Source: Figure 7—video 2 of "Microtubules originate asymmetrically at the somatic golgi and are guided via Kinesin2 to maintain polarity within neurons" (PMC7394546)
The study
The authors image sensory dendritic arborisation (da) neurons in third-instar Drosophila larvae to ask where microtubules start in the cell body and how their growth and polarity are controlled.

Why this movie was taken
It shows a class I da neuron depleted by RNAi of Kap3, the regulatory subunit of the plus-end-directed motor Kinesin-2; control neurons were filmed separately. 221-Gal4 drives both Kap3 RNAi and EB1-GFP. EB1-GFP (greyscale) binds growing microtubule ends and appears as moving spots, or "comets", typically marking plus ends. The larva was partly dissected and imaged by widefield epifluorescence in one focal plane. Left: EB1-GFP alone. Right: the same images with manually made comet tracks; the filled circle is the comet's latest position, and track colours have no meaning. A marks the axon, D the dendrites. One image every 5 s; the printed clock (min:s) runs from 00:00 to 06:35. Playback is 10 frames per second. Scale bar 5 µm.

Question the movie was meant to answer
How do growing microtubule ends behave in the cell body, and near the axon and dendrites, when Kap3 is depleted?

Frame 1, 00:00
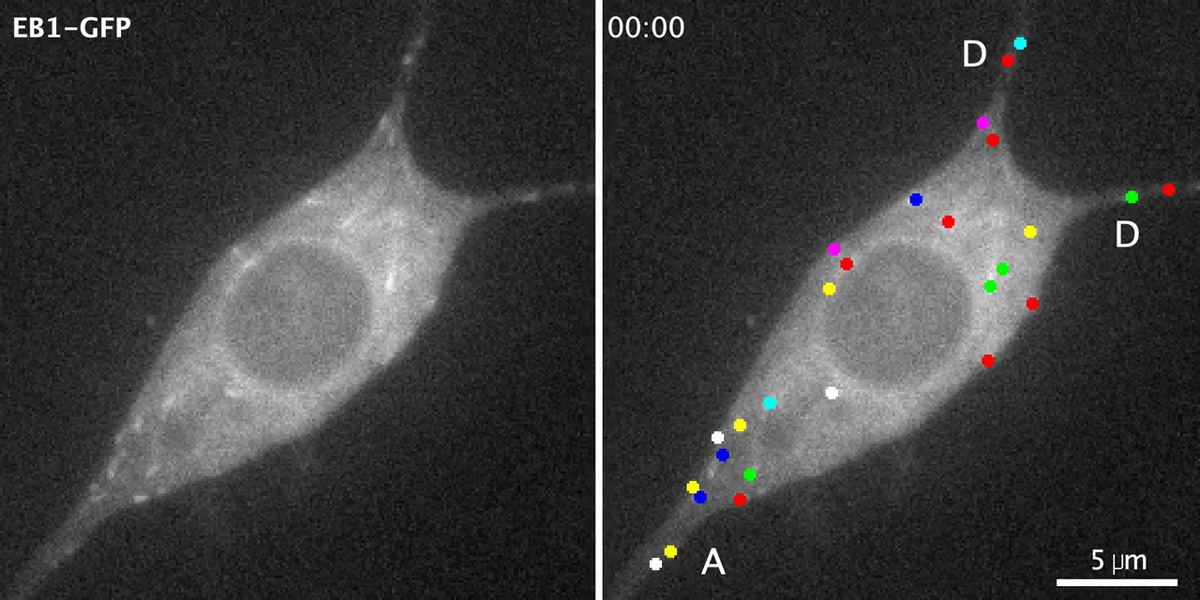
This is the cell body of a class I da sensory neuron, with one axon and two dendrites leaving its opposite ends. Free EB1-GFP fills the cytoplasm and is sparser in the large oval nucleus; on growing microtubule ends it concentrates into short streaks. In other work on fly neurons, axonal microtubules point plus-end-out, whereas most dendritic ones point plus-end toward the soma. The soma therefore faces a routing problem: plus ends growing from it suit the axon, but would be wrongly oriented if they entered dendrites. Kinesin-2, linked to EB1 through APC, is thought to steer growing ends along existing microtubules. Depleting Kap3, which helps Kinesin-2 work with its cargo and adaptors, tests whether that guidance matters here.

Microtubule growth is already widespread. Marked ends lie around the nucleus and along the cell's edges, with a group of about ten where the soma narrows into the axon and just within it. Others sit in both dendrites and at the base of one. Polymerisation evidently persists despite the RNAi, though the degree of depletion isn't visible. One image cannot give direction: a dendritic comet could be leaving the soma or growing normally toward it. Ends outside this focal plane are missed.

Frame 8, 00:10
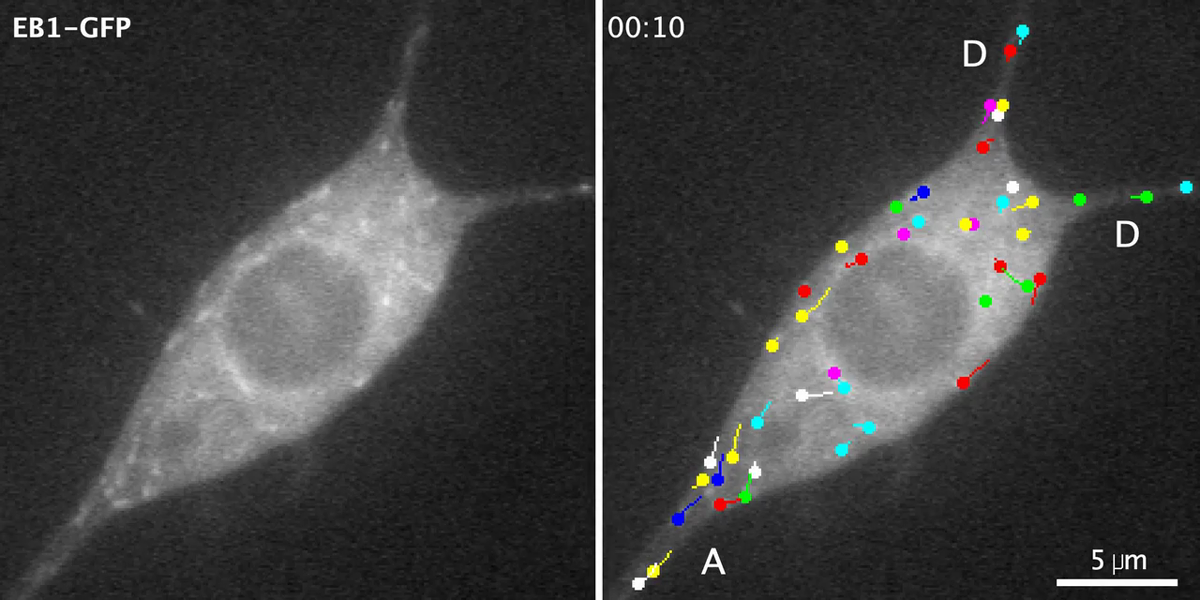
Comet movement now reveals direction, and the two ends of the neuron differ. In the axonal half of the soma, most growing ends run toward or into the axon, including one beside the nucleus and one along the cell edge; one near the axon base heads back. The faster ends cover about 1-1.6 µm in 10 s (0.10-0.16 µm/s), a usual pace for polymerisation in fly neurons, so growth itself looks intact.

In the dendrites, the ends that can be followed move away from the soma over short distances, and one advances through a dendrite base. Another at that base turns back toward the soma. Outward growth means plus-end-out, against the usual dendritic polarity. This fits weakened guidance letting soma-born ends enter, but the sample is small and has no control alongside.

On the dendritic side of the soma, headings are mixed. Many newly marked ends appear, probably from new nucleation, restarted growth or entry into focus; a few earlier ones have gone.

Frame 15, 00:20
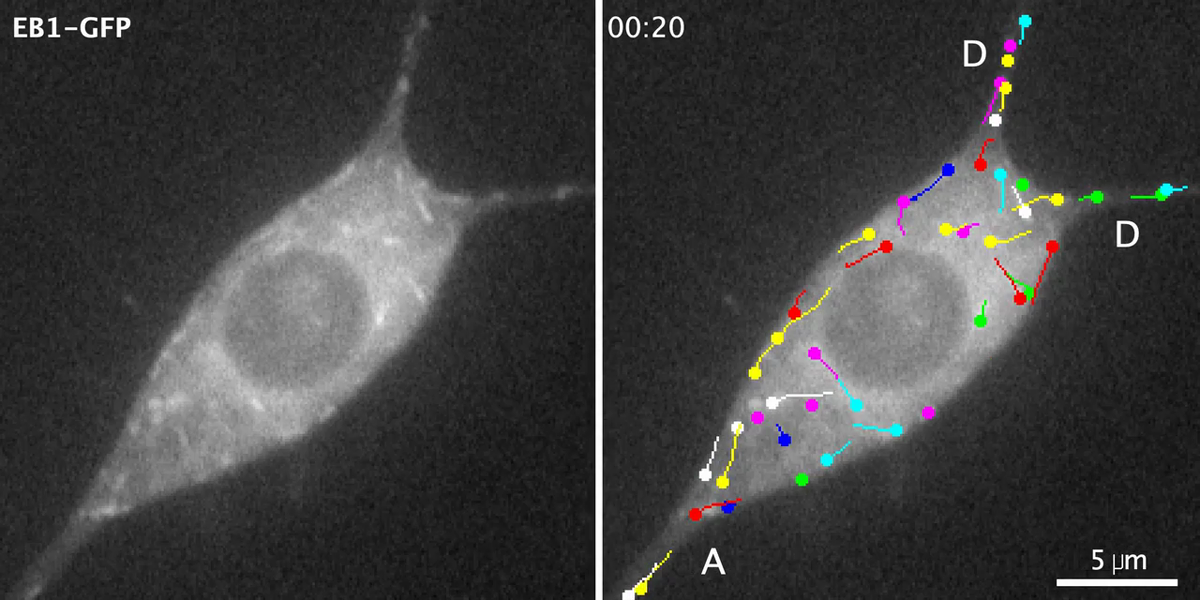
Growing ends continue to enter both kinds of process, and one dendrite now shows microtubules of both polarities. In that dendrite two ends advance away from the soma, while a more distal one grows about 0.8 µm inward, almost meeting one of them. This qualifies the earlier all-outward picture: normal plus-end-inward growth persists alongside the unusual orientation. A soma end also advances about 1 µm to this dendrite's mouth. In the other dendrite, two ends near the base push outward by roughly 0.8-1 µm, whereas the end that had turned back at the base keeps retreating into the soma.

Several soma ends run along the cell edge at about 0.13-0.15 µm/s, some toward the axon and others toward the dendrites, probably following the cortex or existing microtubules. Near the axon, tracked ends advance into or along it, but several marked ends vanish within 10 s, through stalled growth or loss of focus. Depletion may thus leave axonal entry intact while weakening exclusion from dendrites; only controls can show this.

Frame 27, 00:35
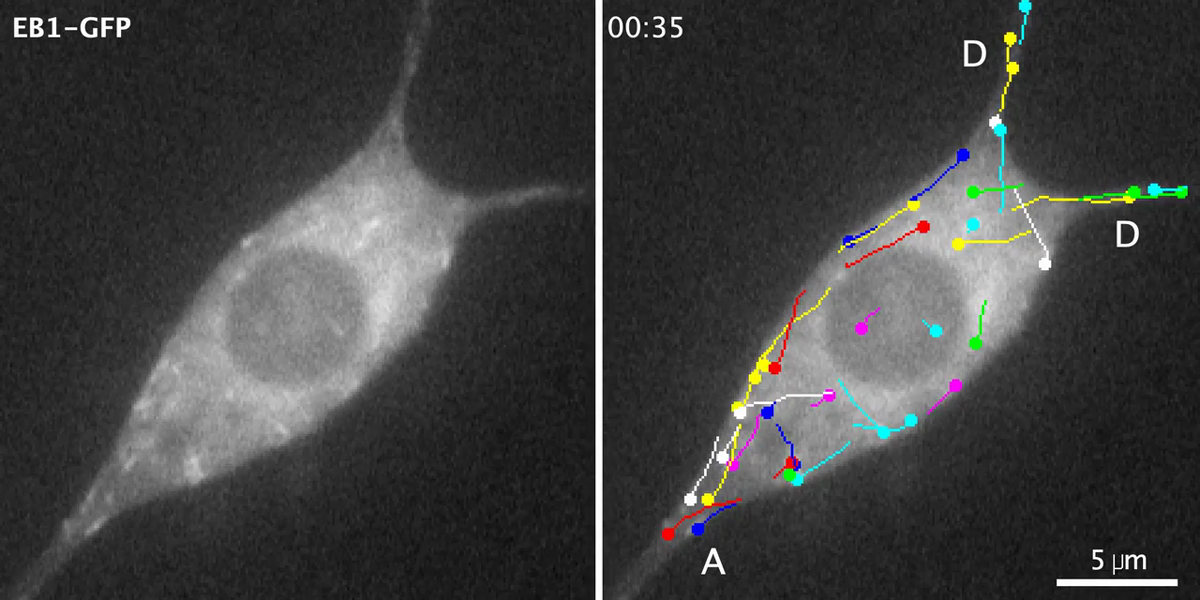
A microtubule that began growing in the soma has now crossed into a dendrite, the clearest evidence yet of growth with the unusual orientation. Its tip, at the dendrite base 15 s ago, has advanced about 3 µm (0.2 µm/s), with its track reaching back into the cell body. Two ends ahead of it also move outward, while the inward-growing one gains only about 0.5 µm, so polarity there stays mixed. A second soma end travels nearly 2 µm to the other dendrite's mouth, where the ends that visibly advance go outward.

Axonal entry continues: two ends move about 1.5 µm into the axon base, and several follow the cell edge behind them. On the dendritic half of that edge, ends pass in opposite directions along almost the same path, so the soma array is itself mixed. Two ends tracked over the nucleus probably grow just above or below it.

Kap3-depleted soma ends can therefore enter dendrites, but how often control neurons exclude or stall them isn't shown here.

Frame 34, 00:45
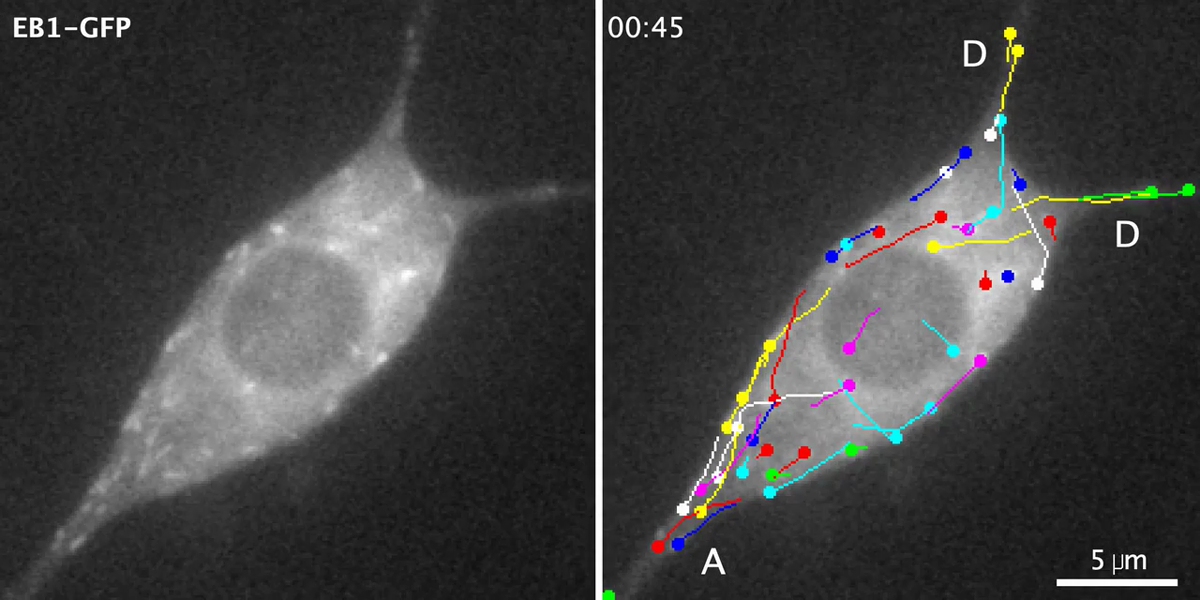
Growth into the axon continues while two soma-born ends slow near one dendrite, the first sign here that dendritic entry may still be resisted. The end that had reached this dendrite's mouth gains only about 0.4 µm in 10 s, and another approaching along the cell edge barely advances. They could be stalling through catastrophe or a physical or signalling barrier; pausing alone can't say which. A neighbour at the mouth retreats about 0.5 µm into the soma, while an end already inside moves outward by about 0.75 µm.

In the other dendrite, outward growth persists. The soma-born end's track now overlaps that of another outward end, and the inward one can no longer be distinguished.

Toward the axon, a stream along the cell edge advances about 0.5-1.6 µm, though one end there runs the opposite way. Along the far edge, two ends grow 1-1.4 µm toward the dendrites. Soma polarity thus stays mixed, and dendritic entry looks permissive but not automatic.

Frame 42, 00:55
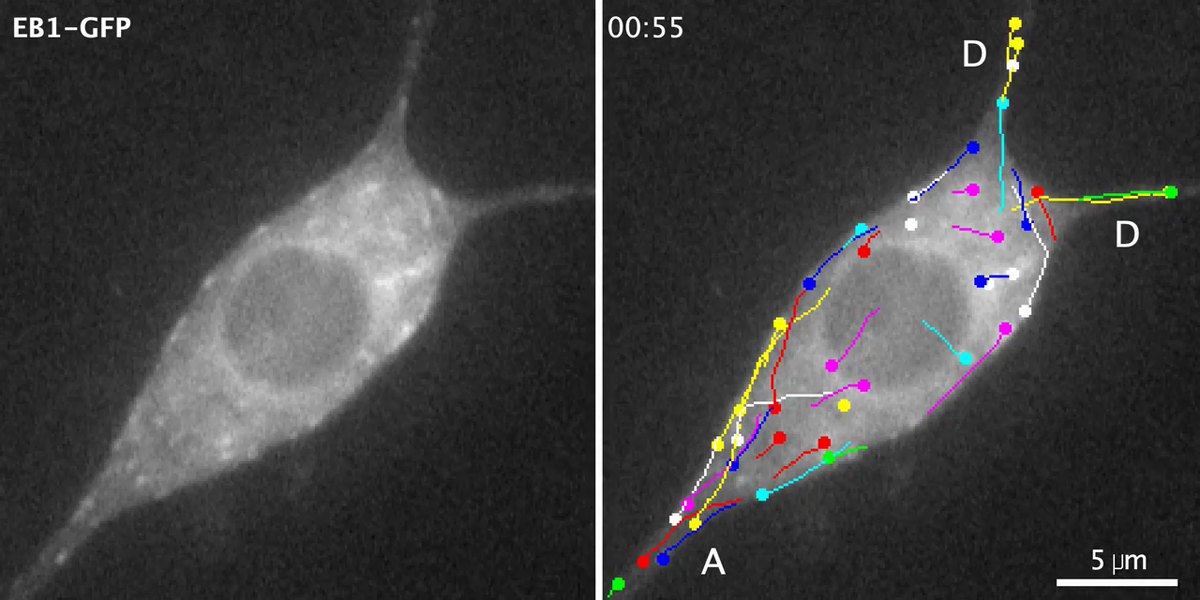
The pause at one dendrite's mouth proves temporary. The soma-born end stalled there picks up again, growing about 0.7 µm into the dendrite, so this delay was not exclusion. Two ends ahead of it edge outward, while its neighbour along the cell edge still gains only about 0.4 µm and another end grows back 1.7 µm into the soma. At the other dendrite, an outward end advances about 0.75 µm. A further soma end reaches its base after roughly 1.3 µm, though its path could still carry it past the opening.

Axonal polarity is not perfectly uniform either. Two ends advance about 0.9 µm outward, but a more distal one grows about 0.6 µm toward the soma, plus-end-in, and thus against the usual axonal arrangement. One such end may be normal background.

Along the far cell edge, two oppositely growing ends close to within about 1 µm, consistent with the soma's antiparallel array. Several other ends disappear, probably through catastrophe or loss of focus.

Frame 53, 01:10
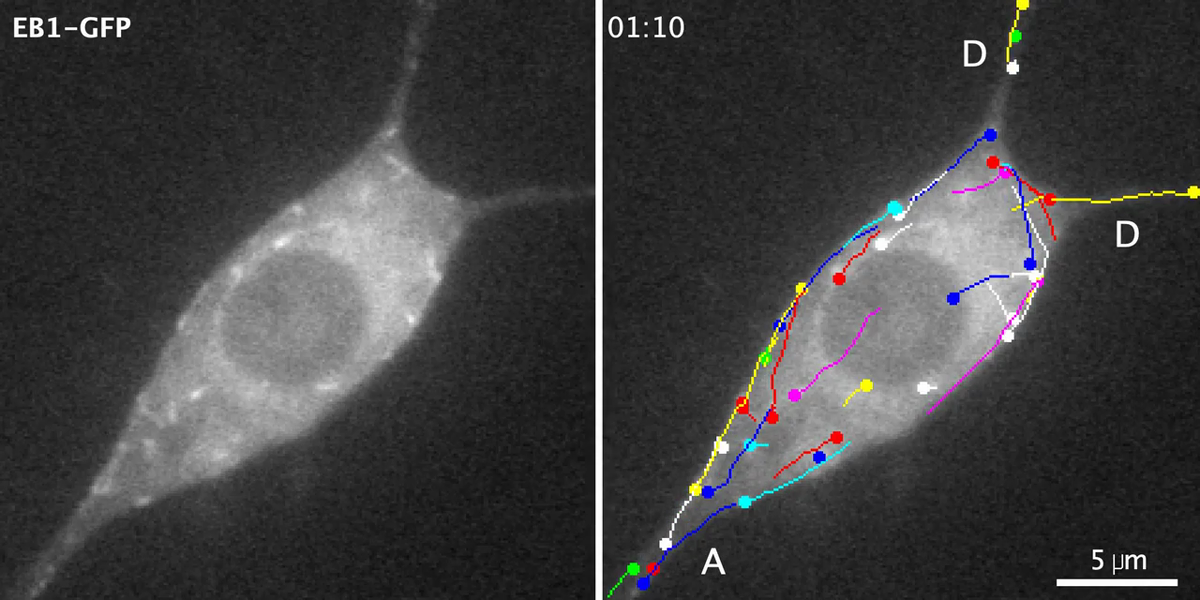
Soma-born microtubules now meet different fates at the dendrites, so entering one does not guarantee continued growth. In one dendrite, the soma-born end advances almost 1 µm more, to over 5 µm beyond the base. In the other, the end that had resumed growth gains only about 0.3 µm before its EB1 spot vanishes, through catastrophe or loss of focus. Its slow neighbour along the cell edge then advances about 0.9 µm to that mouth. The end at the first dendrite's base apparently bypasses the opening, crossing about 2 µm toward the other dendrite.

Along both cell edges, oppositely growing ends pass and keep going for about 2 µm, strengthening the case for an antiparallel soma array. They probably follow separate neighbouring tracks.

Growth into the axon continues, yet its plus-end-in end persists, gaining another 0.9 µm toward the soma. It is therefore a sustained growth event, but whether Kap3 loss causes it still needs controls.

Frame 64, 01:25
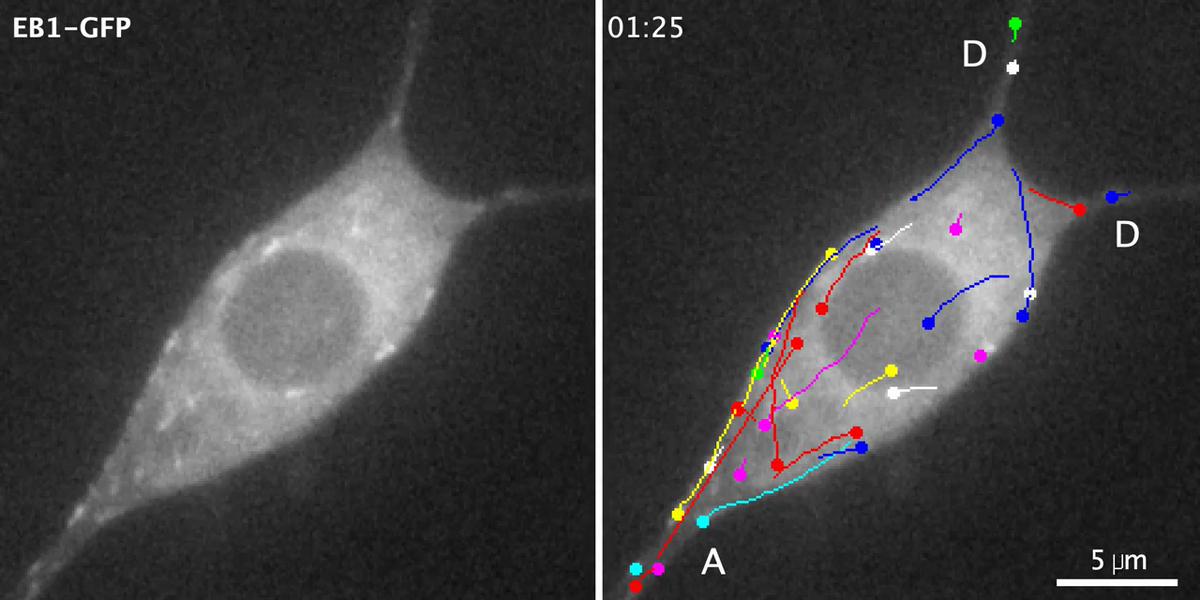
Entry of soma-born microtubules into both dendrites continues, but one of these dendrites also has a growing end of normal polarity again. Another soma end reaches its mouth after growing about 1.3 µm. Ahead of it, a newly marked end grows about 0.7 µm toward the soma, plus-end-in. Kap3 depletion therefore has not simply reversed polarity in this dendrite: outward and inward growth coexist. In the other dendrite, the slow soma end passes the mouth, gaining about 0.7 µm.

The bypassing end described earlier was not headed into that dendrite. It crosses beside the opening, reaches the opposite cell edge and disappears.

In the axon, the plus-end-in comet gains about 0.6 µm, then vanishes through catastrophe or focus loss, while outward growth continues. Soma ends still supply the axon base at 0.08-0.13 µm/s. The sudden, straight 11 µm track would imply over 2 µm/s, so it is probably a linking error, not polymerisation.

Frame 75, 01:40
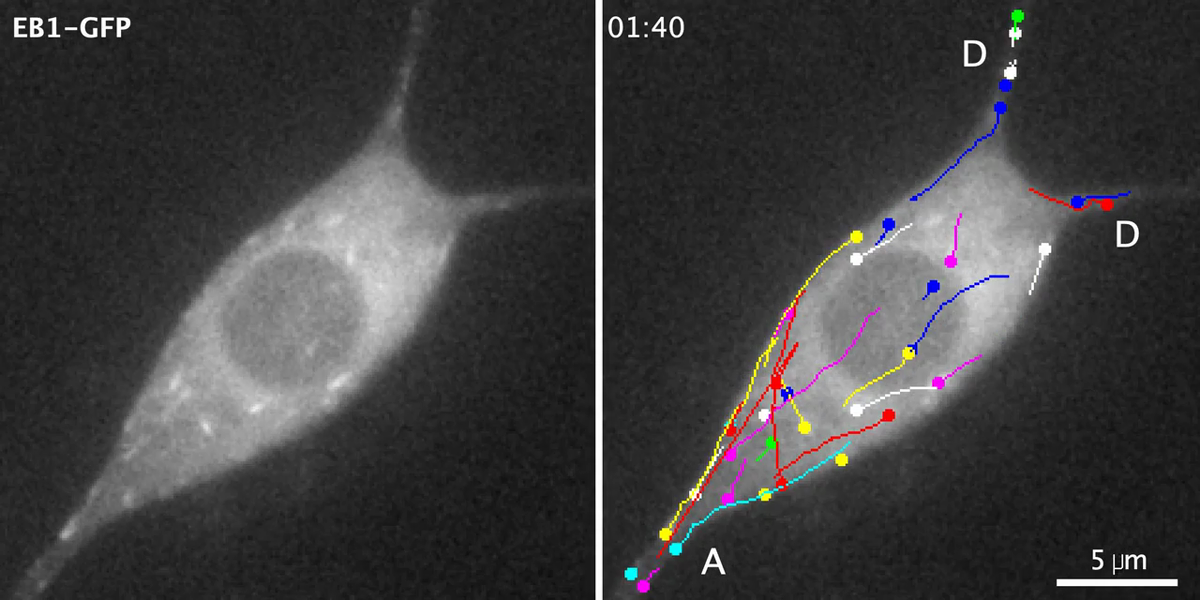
Microtubules of opposite polarity now grow past each other within one dendrite. The soma-born end that had reached its mouth advances about 1.1 µm outward, while the plus-end-in one grows about 1.5 µm toward the soma. They cross after about 10 s and both keep going, so neither visibly blocks the other, and they probably run on separate neighbouring microtubules. This makes mixed polarity there more convincing than two isolated headings did. Another soma end follows the cell edge about 1.9 µm toward this dendrite.

In the other dendrite, the recently entered end slows, adding only about 0.5 µm in 15 s. Ends ahead of it make still smaller moves, too small to establish polarity firmly.

The axonal supply remains faster: two ends advance 1-1.6 µm into its base, and one that had grown over the nucleus covers almost 2 µm in that direction. Along the far cell edge, growth still runs both ways at about 0.11-0.14 µm/s. Kap3 depletion thus coexists with vigorous polymerisation; any defect would lie in guidance rather than growth.

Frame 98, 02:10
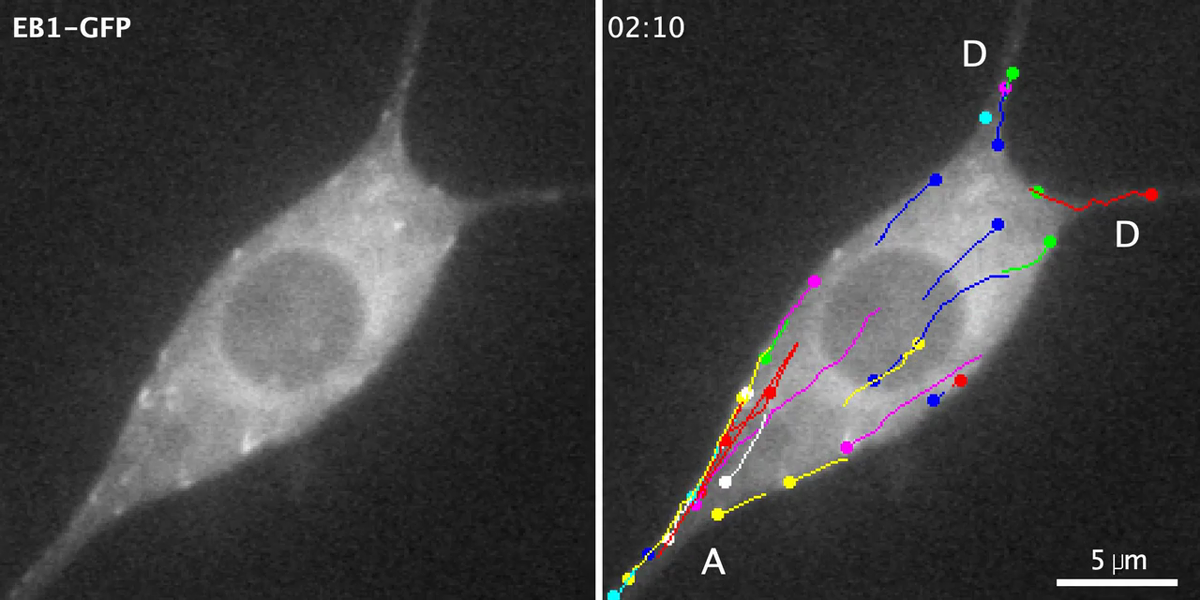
Both dendrites now carry microtubules growing in each direction, so mixed polarity is no longer confined to one. In the dendrite with the passing pair, the plus-end-in comet grows another 3 µm (0.13 µm/s), exits into the soma and disappears; the soma-born one continues outward more slowly (about 0.06 µm/s). In the other, the slowing soma-born end stalls and vanishes. One of the ends ahead of it, too slow to classify earlier, proves to be plus-end-in, growing about 2.4 µm toward the soma, while others move outward.

Soma ends still approach the dendrites: one vanishes at a mouth, while two more advance about 2.5-4 µm. Reaching a mouth thus doesn't ensure entry, although neither exclusion nor catastrophe can be distinguished from focus loss.

Along the far cell edge, growth now favours the axon: three ends run that way for 2-4.7 µm after an opposing one disappears. Axonal entry continues at about 0.07-0.08 µm/s. Normal polarity therefore persists within a disordered array; whether Kap3 loss causes that disorder still needs controls.

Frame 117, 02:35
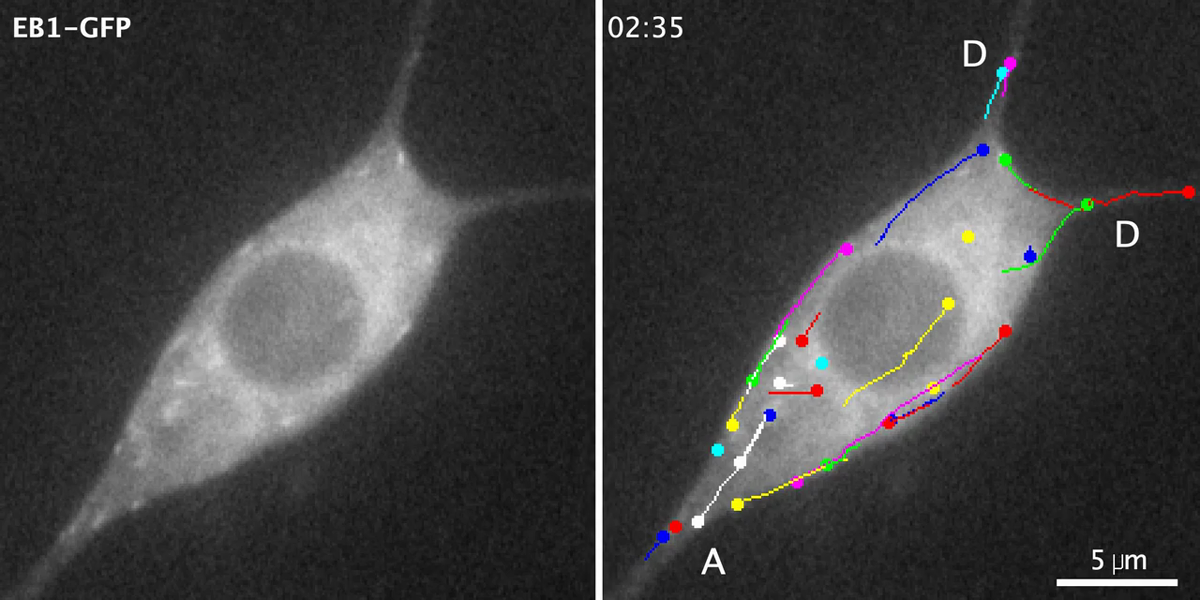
Soma-born microtubules keep feeding the dendrites, while the visible plus-end-in growth there ends. One of the two ends approaching last time follows the cell edge and turns into a dendrite, gaining about 2.1 µm (0.09 µm/s), behind an end already advancing outward. In the other dendrite, the plus-end-in comet reaches the soma and vanishes after 02:15. The ends still visible there grow outward by about 1-2 µm, and a soma end arrives at the base after 2.3 µm. Another end skirts the edge between the dendrites toward the same base, so the route from soma to dendrite isn't a single track.

In the axon, a second plus-end-in comet gains about 1 µm toward the soma, opposite two ends growing outward by roughly 1.8 µm. The earlier inward end was therefore not unique, though two don't establish a Kap3 effect.

Antiparallel growth returns to the far cell edge: one end runs 2.8 µm toward the dendrites while others run toward the axon. Another soma end heads axonward at 0.17 µm/s, so polymerisation remains robust.

